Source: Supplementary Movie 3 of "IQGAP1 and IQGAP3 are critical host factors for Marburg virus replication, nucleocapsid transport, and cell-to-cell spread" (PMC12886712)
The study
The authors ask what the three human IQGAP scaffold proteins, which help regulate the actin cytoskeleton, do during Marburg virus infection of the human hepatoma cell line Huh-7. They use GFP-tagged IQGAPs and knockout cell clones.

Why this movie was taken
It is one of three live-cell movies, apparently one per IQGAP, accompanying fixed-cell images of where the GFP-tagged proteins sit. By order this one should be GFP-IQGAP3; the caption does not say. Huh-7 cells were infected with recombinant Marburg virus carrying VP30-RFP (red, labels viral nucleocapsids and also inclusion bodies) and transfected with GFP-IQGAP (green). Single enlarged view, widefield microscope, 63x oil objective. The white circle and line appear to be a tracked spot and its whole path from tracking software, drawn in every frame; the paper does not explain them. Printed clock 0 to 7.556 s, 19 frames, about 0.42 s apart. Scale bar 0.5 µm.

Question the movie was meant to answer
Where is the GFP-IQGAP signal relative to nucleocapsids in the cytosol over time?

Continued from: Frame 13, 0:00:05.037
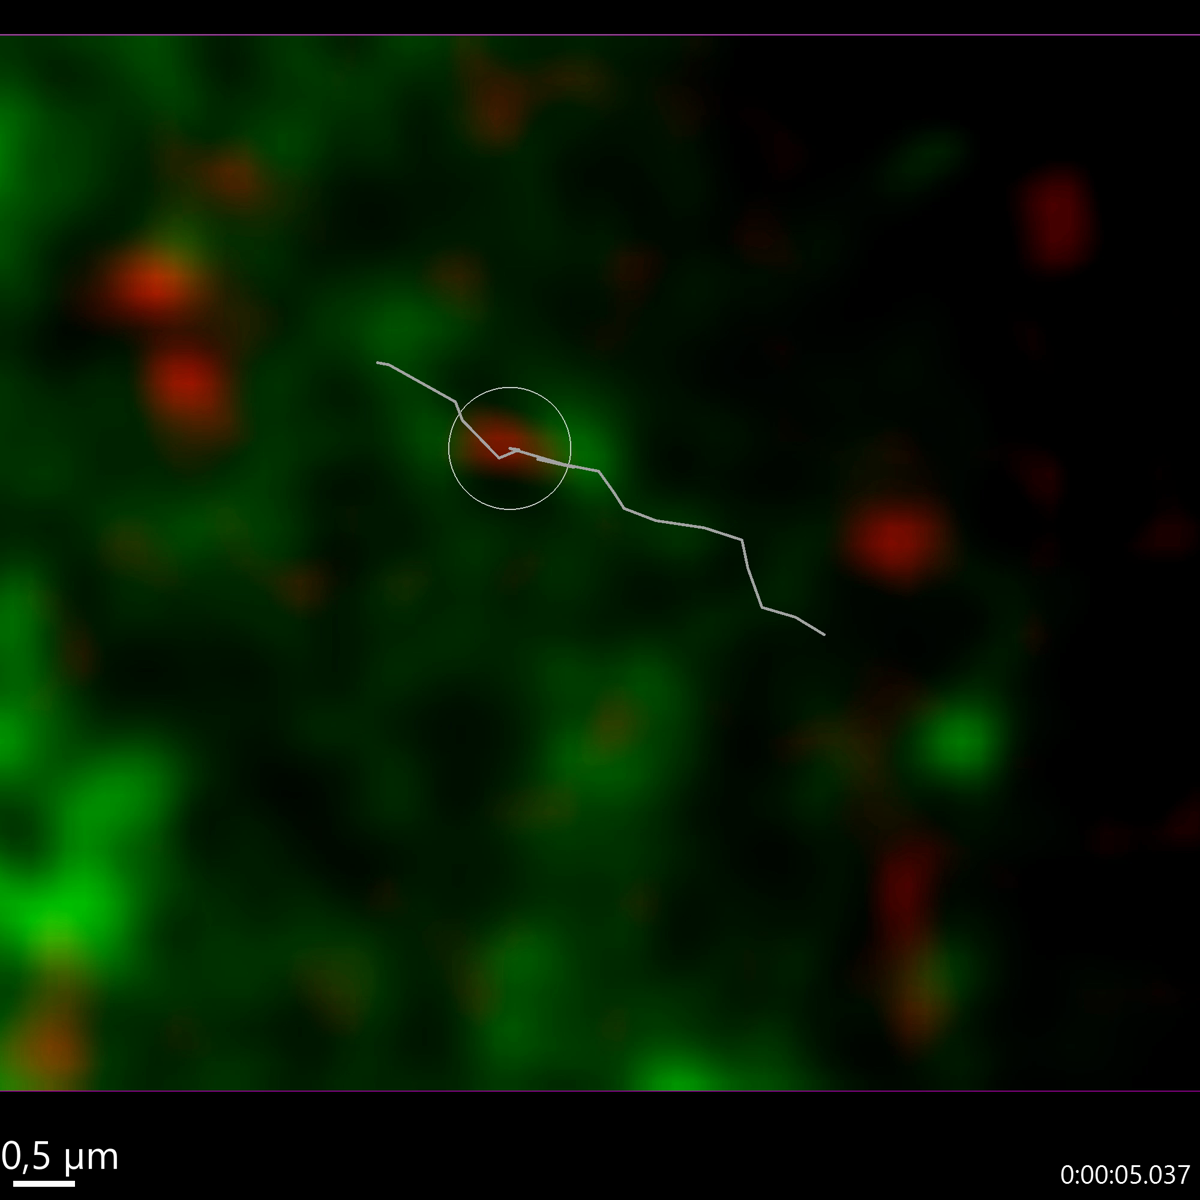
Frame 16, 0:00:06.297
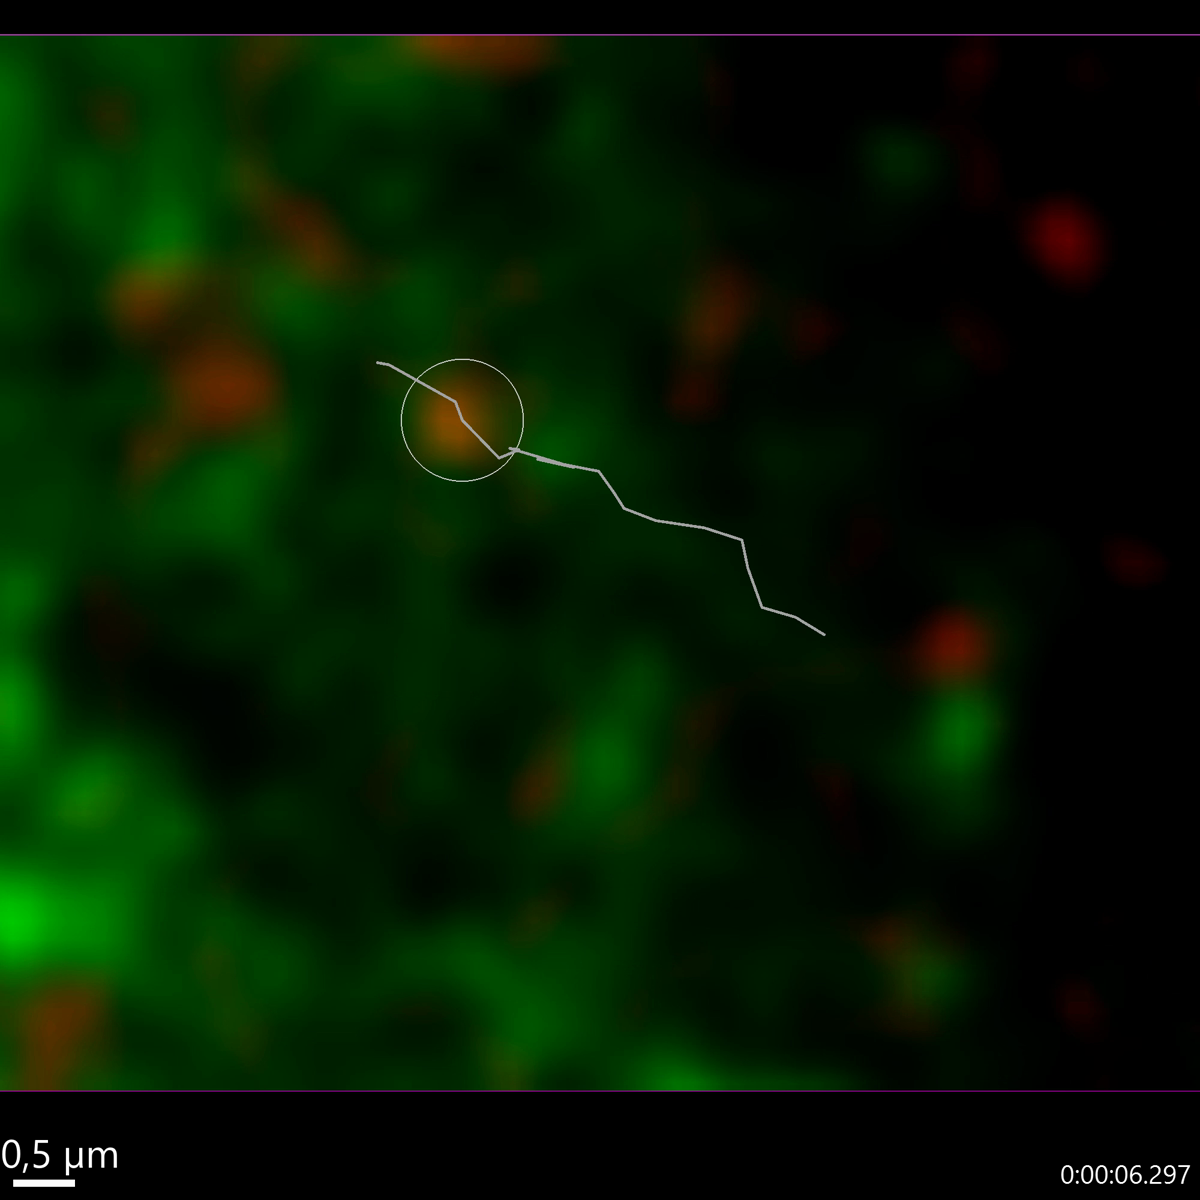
The tracked nucleocapsid pauses, then sets off again. It gains only about 0.1 µm net over 0.84 s, then about 0.4 µm in the next 0.42 s (1 µm/s) on a new heading. Its VP30-RFP rod turns partly toward that heading during the pause while fading, then returns as a compact spot, probably through tilt or focus. Another stop-turn-go cycle fits actin pushing intermittently.

The GFP-IQGAP patch at its rear keeps most of its brightness through the pause and edges forward by about a quarter micrometre, while the older trail thins. IQGAP is therefore still building up on the path just covered rather than riding on the particle, as expected if it binds tail actin that is left in place. The nucleocapsid's body now overlaps GFP-IQGAP strongly, but it has run into a patch that was already there before it arrived. Overlap in widefield blur is thus a likelier explanation than recruitment to the virus.

The neighbouring nucleocapsid, if still the same particle, returns in two quick steps to the edge of its nearly stationary IQGAP spot. That favours repeated encounters, perhaps on shared actin or by chance, over stable attachment.

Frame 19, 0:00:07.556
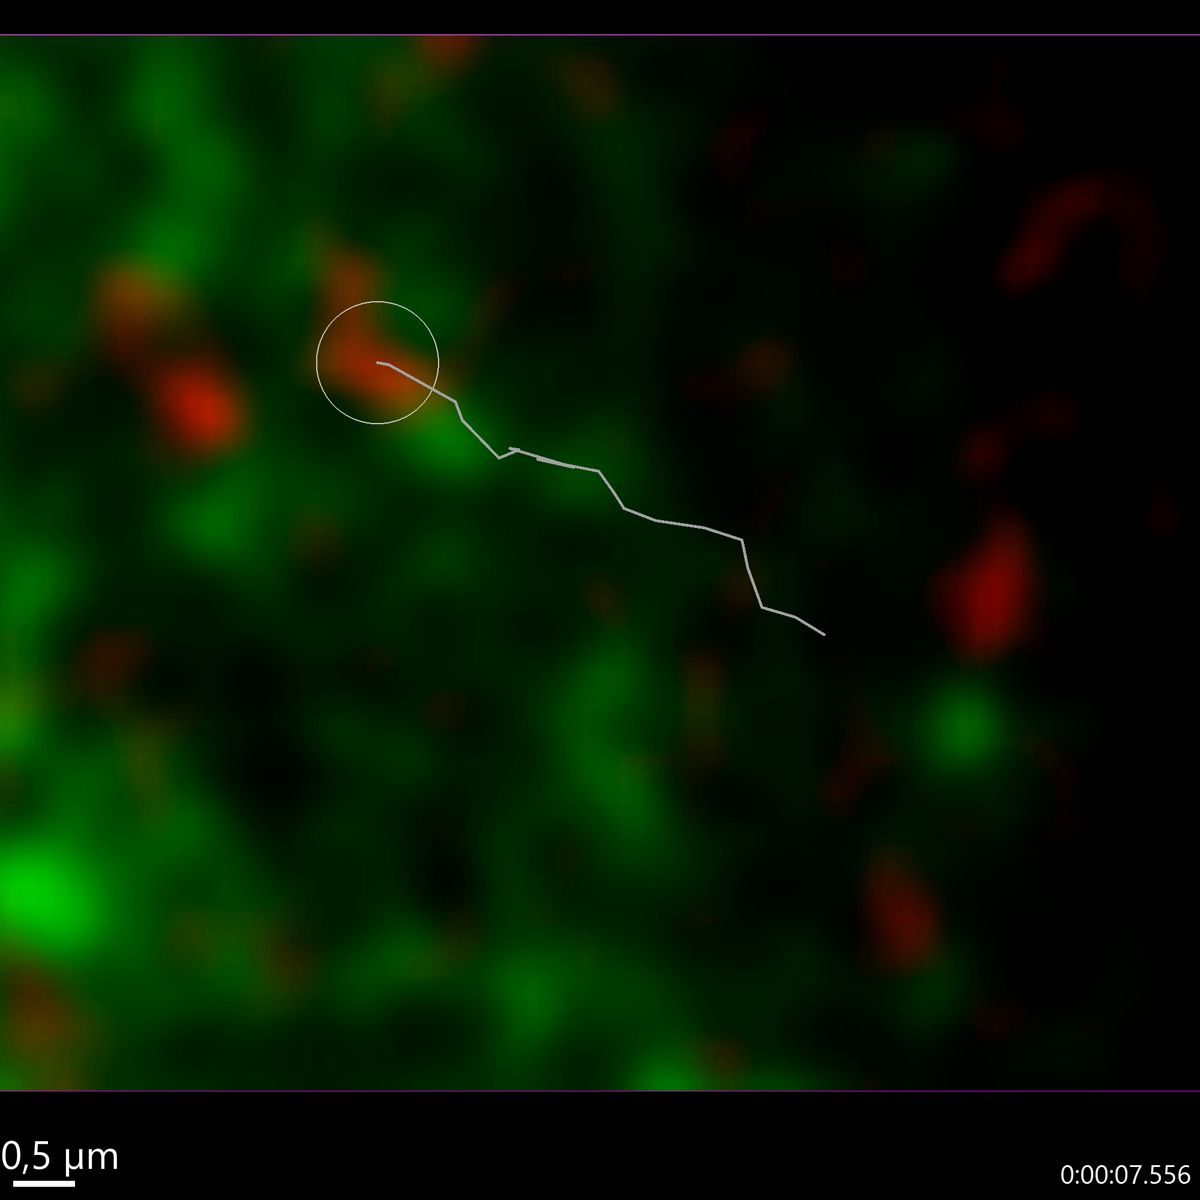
The tracked nucleocapsid ends by meeting another VP30 body. That body approaches from ahead over the last second, and the two then form the final bent shape, probably two nucleocapsids touching. The track barely advances for 0.42 s, jumps about 0.6 µm and halts, but the brightest VP30 on its side moves only about half that, so the jump is partly the tracker shifting onto the joined shape. Net travel is roughly 4 µm in 7.6 s, consistent with intermittent actin-driven transport.

Two GFP-IQGAP patches now lie on the path behind it. The older trail patch brightens again at 6.7 s and then fades. A second adjoins the nucleocapsid's rear after the jump and persists; it sits where an IQGAP patch already stood, but becomes about half again as bright once the nucleocapsid has passed. Renewed IQGAP gain behind the particle fits a continuing tail, although for this patch a fluctuation of existing meshwork is harder to exclude. The body itself has lost its earlier overlap, favouring passing contact over stable recruitment.

The neighbouring nucleocapsid lingers by its IQGAP spot for about 0.8 s, then leaves by roughly 0.7 µm while the spot stays, supporting transient encounters.

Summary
Marburg virus nucleocapsids carry the RNA genome and, from other work, travel through the cytosol on polymerizing actin. IQGAPs bind actin and its regulators, and IQGAP1 has been seen trailing moving nucleocapsids like a comet tail (PMC4199773). Here one VP30-RFP-labelled nucleocapsid travels about 4 µm net in 7.6 s, from GFP-IQGAP-poor into GFP-richer cytoplasm. It moves at about 0.65–0.8 µm/s until 2.9 s, often along its long axis, then in stop-turn-go bursts of about 1 µm/s with a near-stall around 5.0 s. Directed, axial motion fits a push from behind, but actin is unlabelled, and the last jump is partly the tracker joining it to a second VP30 body. GFP-IQGAP rises along the travelled path about 1 s after the nucleocapsid passes and fades over the next few seconds: faint from about 2.5 s, a band following the bends by 4.2 s, and a bright patch from 4.6 s. A neighbouring nucleocapsid, if one particle throughout, leaves and revisits a nearly stationary IQGAP spot.

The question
GFP-IQGAP (probably IQGAP3) lies mostly behind the tracked nucleocapsid and in the surrounding cytosol, not stably on its body. The rise after passage is far larger along the real path than along shifted copies of it, so chance is an unlikely explanation for the trail as a whole; the first micrometre alone is weak evidence. The body overlaps GFP strongly only around 6.3 s, when it crosses a patch already there, which then brightens at its rear. Such a trail is left in place and replaced from the front, as expected of IQGAP on tail actin; a companion movie of the same study shows a brighter, longer one behind another nucleocapsid. The neighbour touches its IQGAP spot at 1.679 s, is well clear at 4.198 s and is close again by 6.297 s, so that spot is not attached to it. One track, widefield blur and unlabelled actin leave open whether IQGAP helps drive movement.

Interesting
First, the tracked nucleocapsid moves away from the GFP-poor side, possibly the cell margin, although budding requires reaching the plasma membrane. Transport may be directed locally by actin rather than outward. The direction is clear, but the margin is a guess; a membrane marker and many tracks would test it.

Second, IQGAP comes up about 1 s after passage, more than half a micrometre behind the rod's centre, and is brightest around the stall. It might join ageing filaments rather than the growing end, or pile up where the tail is made in one place. The delay repeats along the path but rests on one particle; simultaneous actin imaging and many tracks would test it.

Third, two VP30 bodies usually lying about 0.4–1 µm apart each stay within roughly half a micrometre of where they began, changing shape, while the tracked nucleocapsid crosses 4 µm. They may be tethered, entangled or lacking an actin tail. Their confinement is fairly certain, its cause is not; super-resolution imaging with labelled actin, and Arp2/3 inhibition, could separate these.

